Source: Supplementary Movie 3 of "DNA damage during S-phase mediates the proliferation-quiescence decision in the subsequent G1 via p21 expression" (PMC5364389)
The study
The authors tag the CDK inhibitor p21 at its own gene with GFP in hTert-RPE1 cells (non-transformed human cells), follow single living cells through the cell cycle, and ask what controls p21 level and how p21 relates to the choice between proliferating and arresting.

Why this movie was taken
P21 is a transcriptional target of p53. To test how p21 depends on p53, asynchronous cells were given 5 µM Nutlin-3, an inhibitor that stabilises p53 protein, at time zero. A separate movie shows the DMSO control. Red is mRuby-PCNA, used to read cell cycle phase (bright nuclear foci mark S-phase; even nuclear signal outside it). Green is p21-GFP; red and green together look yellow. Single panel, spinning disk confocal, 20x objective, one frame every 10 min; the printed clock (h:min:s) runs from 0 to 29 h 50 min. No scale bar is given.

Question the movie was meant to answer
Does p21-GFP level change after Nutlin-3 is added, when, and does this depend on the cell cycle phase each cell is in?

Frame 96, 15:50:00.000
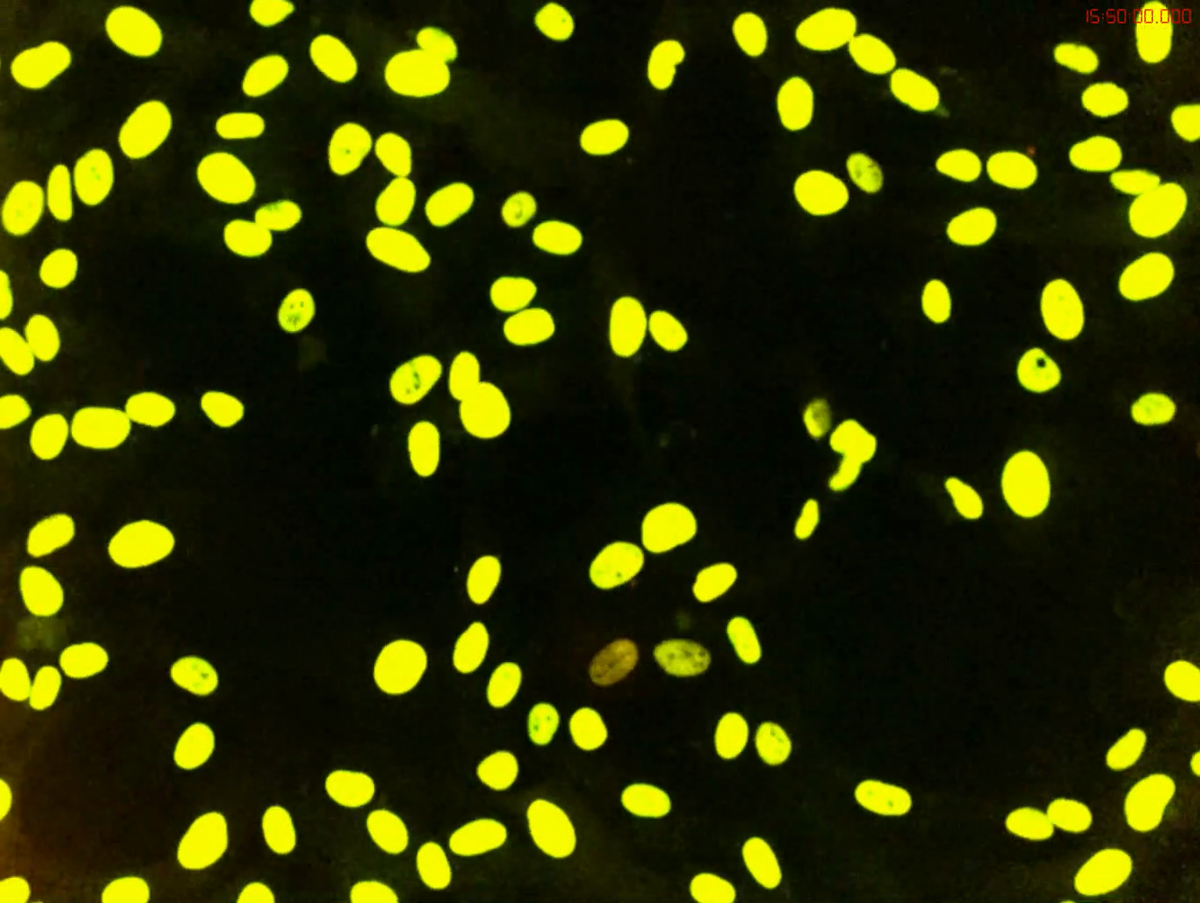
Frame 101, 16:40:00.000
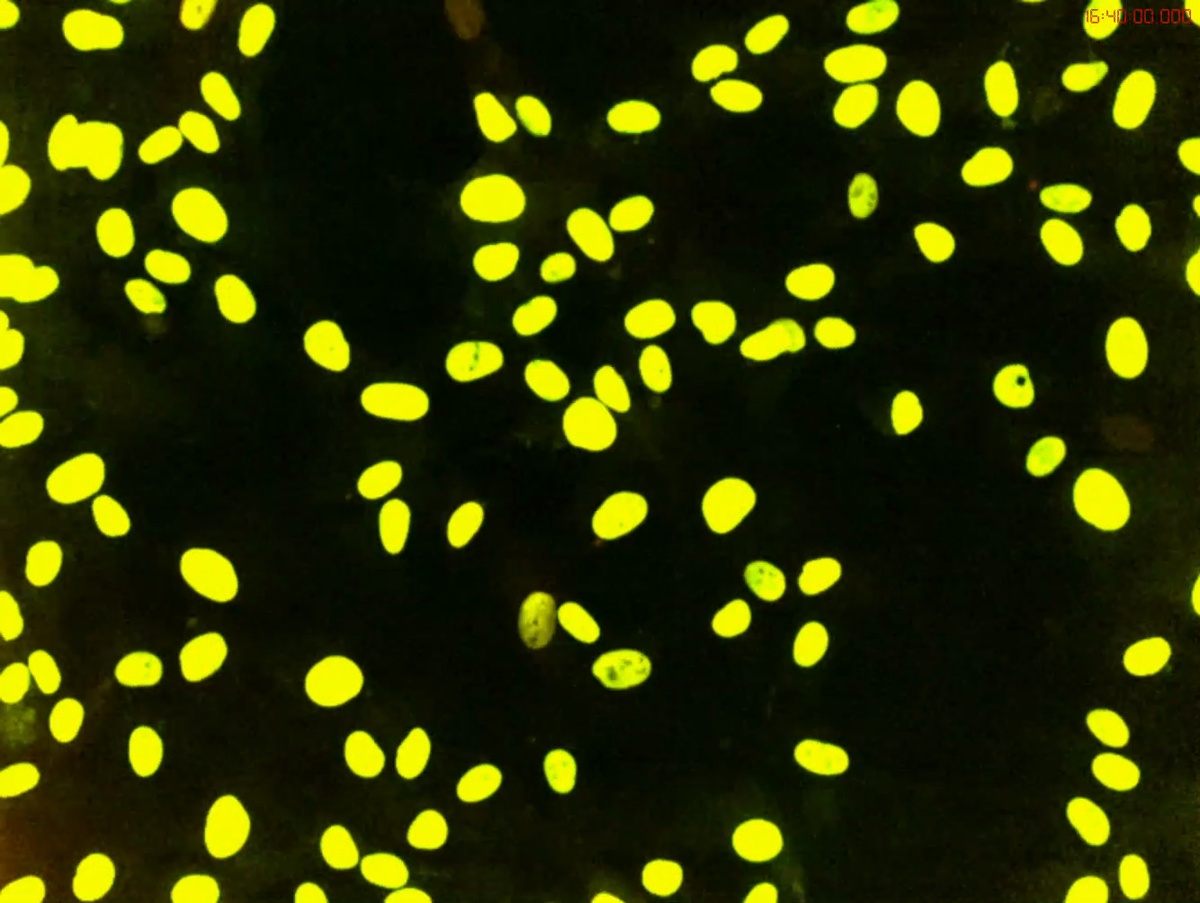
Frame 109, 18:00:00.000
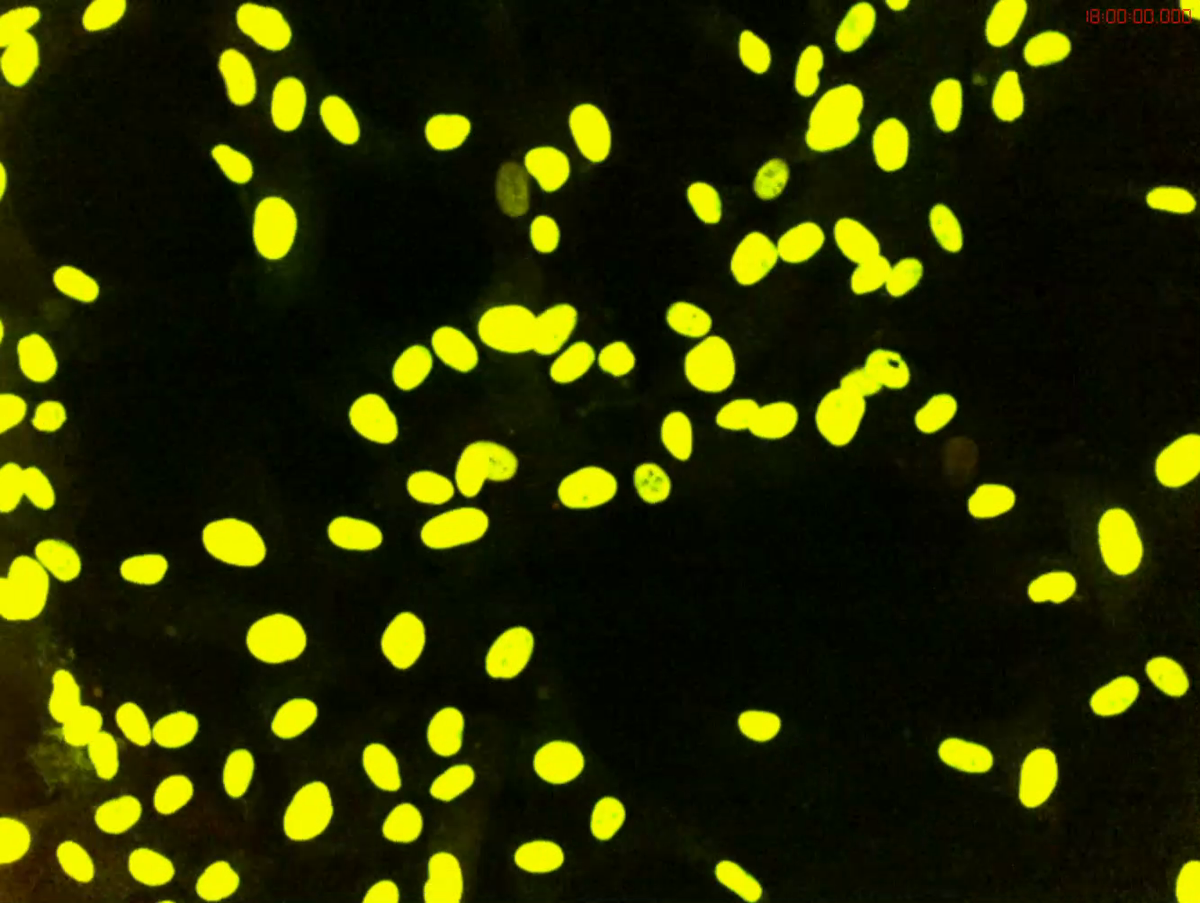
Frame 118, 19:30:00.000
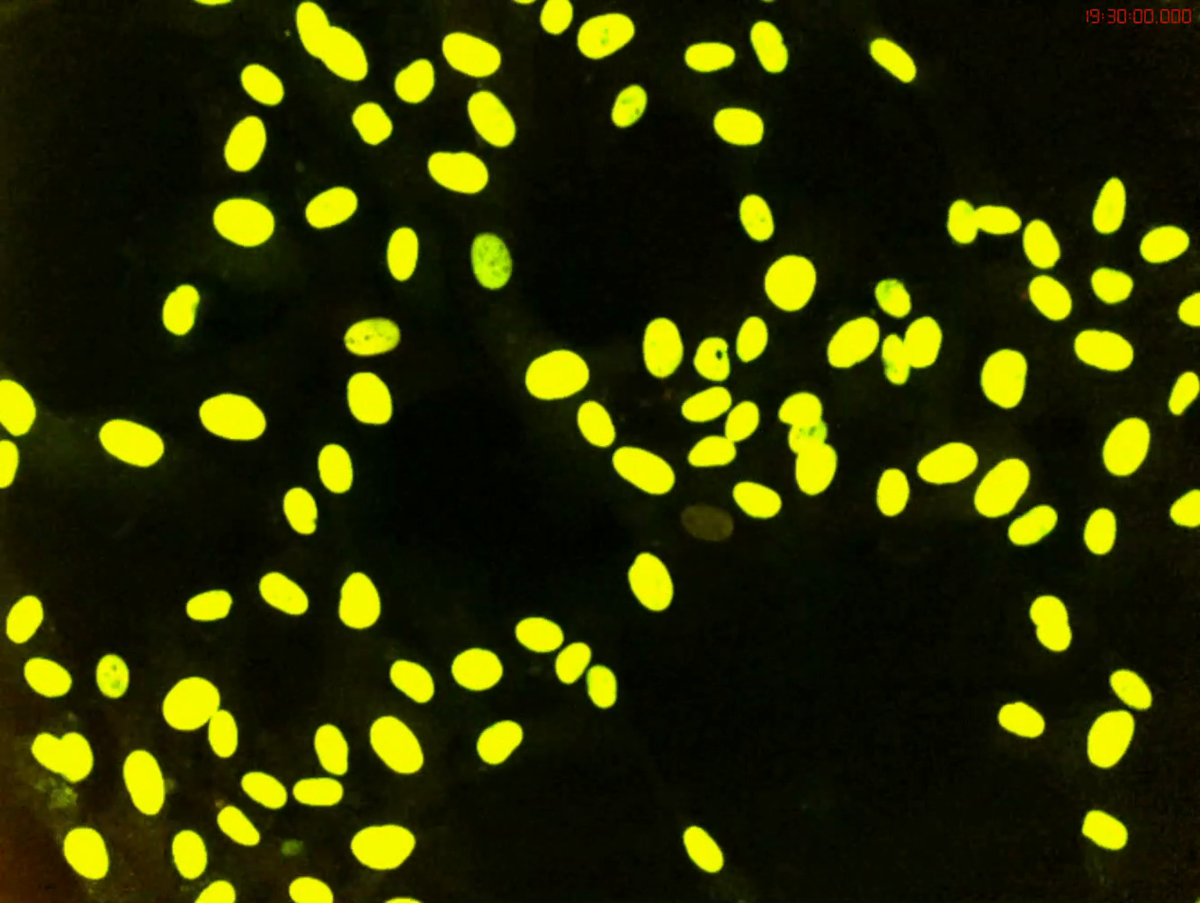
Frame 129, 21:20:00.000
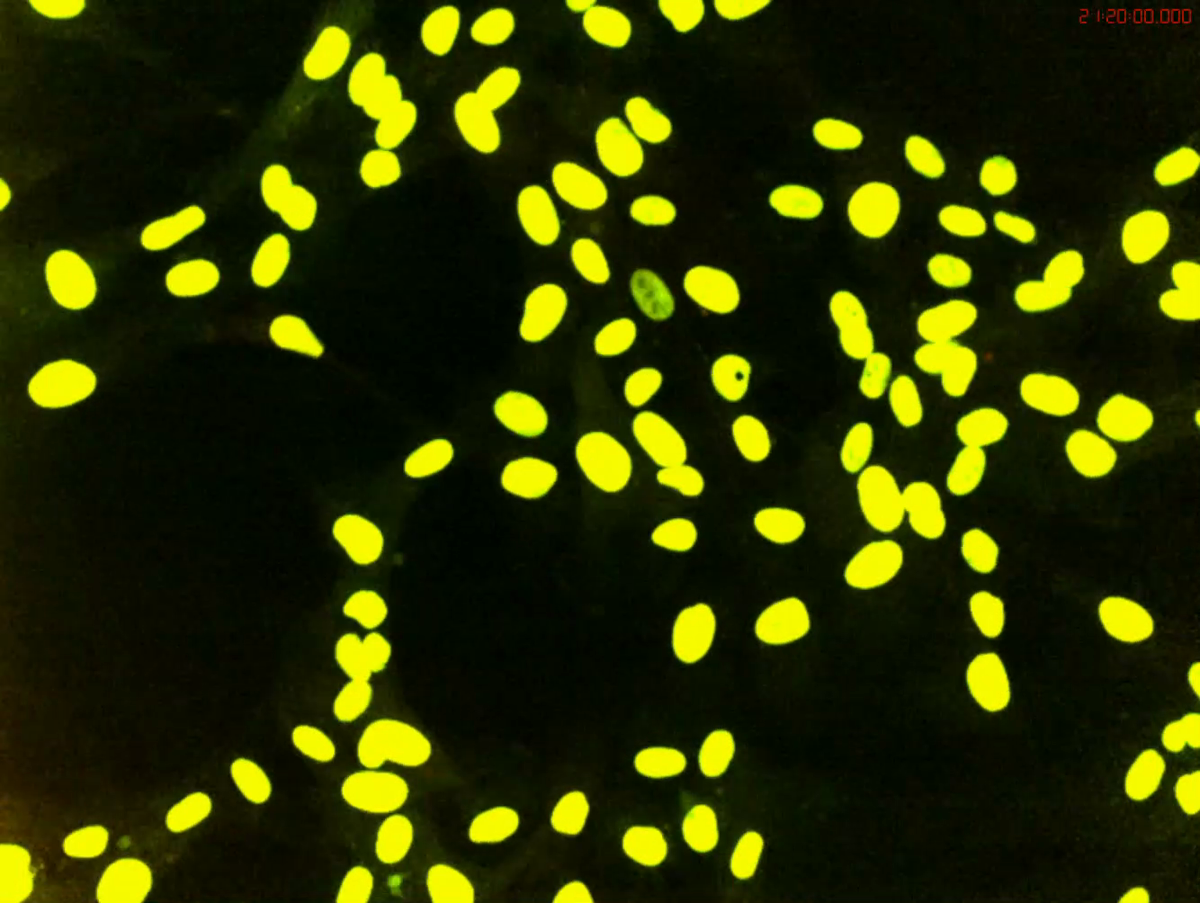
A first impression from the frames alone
Abrupt tears of the p21-high layer become more frequent, with repeated recoil and respreading. Seen: nuclei in a strand crumple and leave bare space within about 10 min near 15:40, 22:10, 24:40, 25:40 and 26:40, with a larger collapse between 28:10 and 28:30. Crumpled nuclei usually smooth out and reconnect in between. Spacing falls from hours to roughly one to two hours after 24 h, like stick-slip failure of a contractile sheet. Established: connected adherent cells carry actomyosin tension. Inference: sustained p53/p21 arrest may raise contractility, weaken matrix adhesion, or leave too few cells to fill gaps. The summary found no comparable tear in the DMSO field. Few events, one field and moving field boundaries limit any claim about rhythm.

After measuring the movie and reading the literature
Holes and sudden recoils in one drug-treated layer
In one movie of human cells given a drug that stabilises p53, pieces of the cell layer let go and spring back within about ten minutes on at least four occasions while bare areas widen; recoils this large were not seen in two control movies, but one treated field cannot show whether the drug, p53 or p21 is the cause.

What cannot be said comes first. There is one Nutlin movie, so nothing here shows that the drug, p53 or p21 causes the tearing, and the movies hold no force, actin or adhesion signal. The tests that would decide it (more Nutlin wells, p21KO or p53-depleted cells, another arrest, no-laser fields) cannot be run on these files.

What is seen is a layer that comes apart. From about 13 h, by eye, nuclei gather into cords around bare areas. At least four times, at 22:10, 25:40, 26:40 and 28:20-28:30, part of the layer retracts within one or two frames. At 22:10 nuclei are pressed together and folded, then smooth out and spread again over the next hour. The last retraction leaves threads and does not recover by the end. The field does not jump at these times, and cytoplasm leaves with the nuclei.

A count of nuclei vanishing from their neighbourhood in one step finds these four on its own. Groups of four or more occur in 6 of 179 Nutlin steps, 1 of 179 with DMSO and 0 of 255 unperturbed; groups of six or more, in 2, 0 and 0. At matched density groups of three or more occur in 15 of 144 Nutlin steps and 4 of 176 control steps.

Several measurements weaken this. All four of those control events are in DMSO (4 of 72), so the contrast with the proper control is about twofold. At the strictest setting it is 5 of 144 against 2 of 176, not significant. Only one event of six or more lies in density-matched frames. Nutlin cells move more in general, and segmentation is not equal between movies. Holes clearly exceed DMSO only after about 18 h, and sparse control fields start with holes as large. The small events may be ordinary movement; the four seen ones are not.

The reader's rising frequency is not established: three settings give a flat rate after 15 h, the strictest leans upward on seven events. Stick-slip is not shown.

The movement looks like active dewetting, as reported for RAS-activated epithelium. CDK1 supports adhesion complexes, so arrest could reduce grip; but p53 and p21 have also been reported to speed gap closure, and arrest did not prevent RAS dewetting. Lack of new cells or a peeling well remain strong rivals. Stills of the Cdt2-depleted movie show a bare area and cords, unmeasured.

Fig 2, Supplementary Fig 3, the searched text and the review file do not mention it. What is new is one sighting, with cause unknown.

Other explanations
Shares overlap, since these can act through a tensed layer.
1. Arrest only stops filling of gaps (about 25% as main cause). For: counts diverge, Nutlin about 95 at 26 h, DMSO about 180. Against: large recoils are absent in controls at similar count, though only one event of 6 or more lies in the matched Nutlin frames.
2. Local coating defect, well edge or whole-sheet peeling in this well, unrelated to p53 (about 30%). For: one field; the last collapse enters from the lower left. Against: separate sites. Cannot be excluded.
3. Off-target or toxic effect of 5 uM Nutlin-3 (about 10%). Debris and rounded cells are seen; death was not counted.
4. Laser damage in p53-stabilised cells (about 10%). The authors tested 488 nm exposure, as far as read not with Nutlin.
5. Faster general movement plus segmentation error explains the small events (about 40% for groups of 3-4; <5% for the four seen by eye).
6. Stage shift or splice (<3%).
7. Stick-slip with shortening interval (about 10%): flat at three of four settings, leaning upward at the strictest on 7 events.

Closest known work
NEAREST OPENED: PMC8514103 (passages). RAS-activated MCF10A monolayers lower matrix adhesion, raise tension and dewet abruptly about a day after induction; ROCK or myosin II inhibition prevents it, arrest with RO-3306 does not. Same: abrupt retraction of a layer after a uniform signal inside cells. Differs: oncogene, confined islands on soft gel, mechanics measured. What is left as new: the sighting of local recoils and hole growth in a Nutlin-treated RPE1 layer, in one field; no mechanism.
PMC6122981 (passages): CDK1-cyclin A2 promotes adhesion complexes in interphase. Differs: no Nutlin, no layer tearing.
PMC9091983 (opened; commentary on Kozyrska 2022, original not opened): p53 and p21 make leader cells and speed gap closure. Differs: opposite outcome, needs unlike neighbours.
Abstracts only: PMC11525174, rupture of stretched monolayers; PMC12301658, cyclin-CDK1 in motility. Ten searches found no p53- or Nutlin-driven tearing of a cell layer; they cover titles and abstracts of open papers only.

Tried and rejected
First segmentation printed nothing and was rewritten. A local compaction measure was higher in Nutlin but flagged ordinary crowding from about 5 h, with no clear tear on checking (frames 34, 57-61, 82, 89), so it was dropped. Earlier wording that the rate is flat and that bare areas exceed controls from 13 h was too strong and is narrowed here: the 55 px setting leans toward a rise (2/50 to 5/34), and measured holes separate from DMSO only after about 18 h. Steps 71 and 98 (size 4) were not confirmed one by one by eye. A test against DMSO alone and recoil counts in movie 5 were not run; no calls remain.

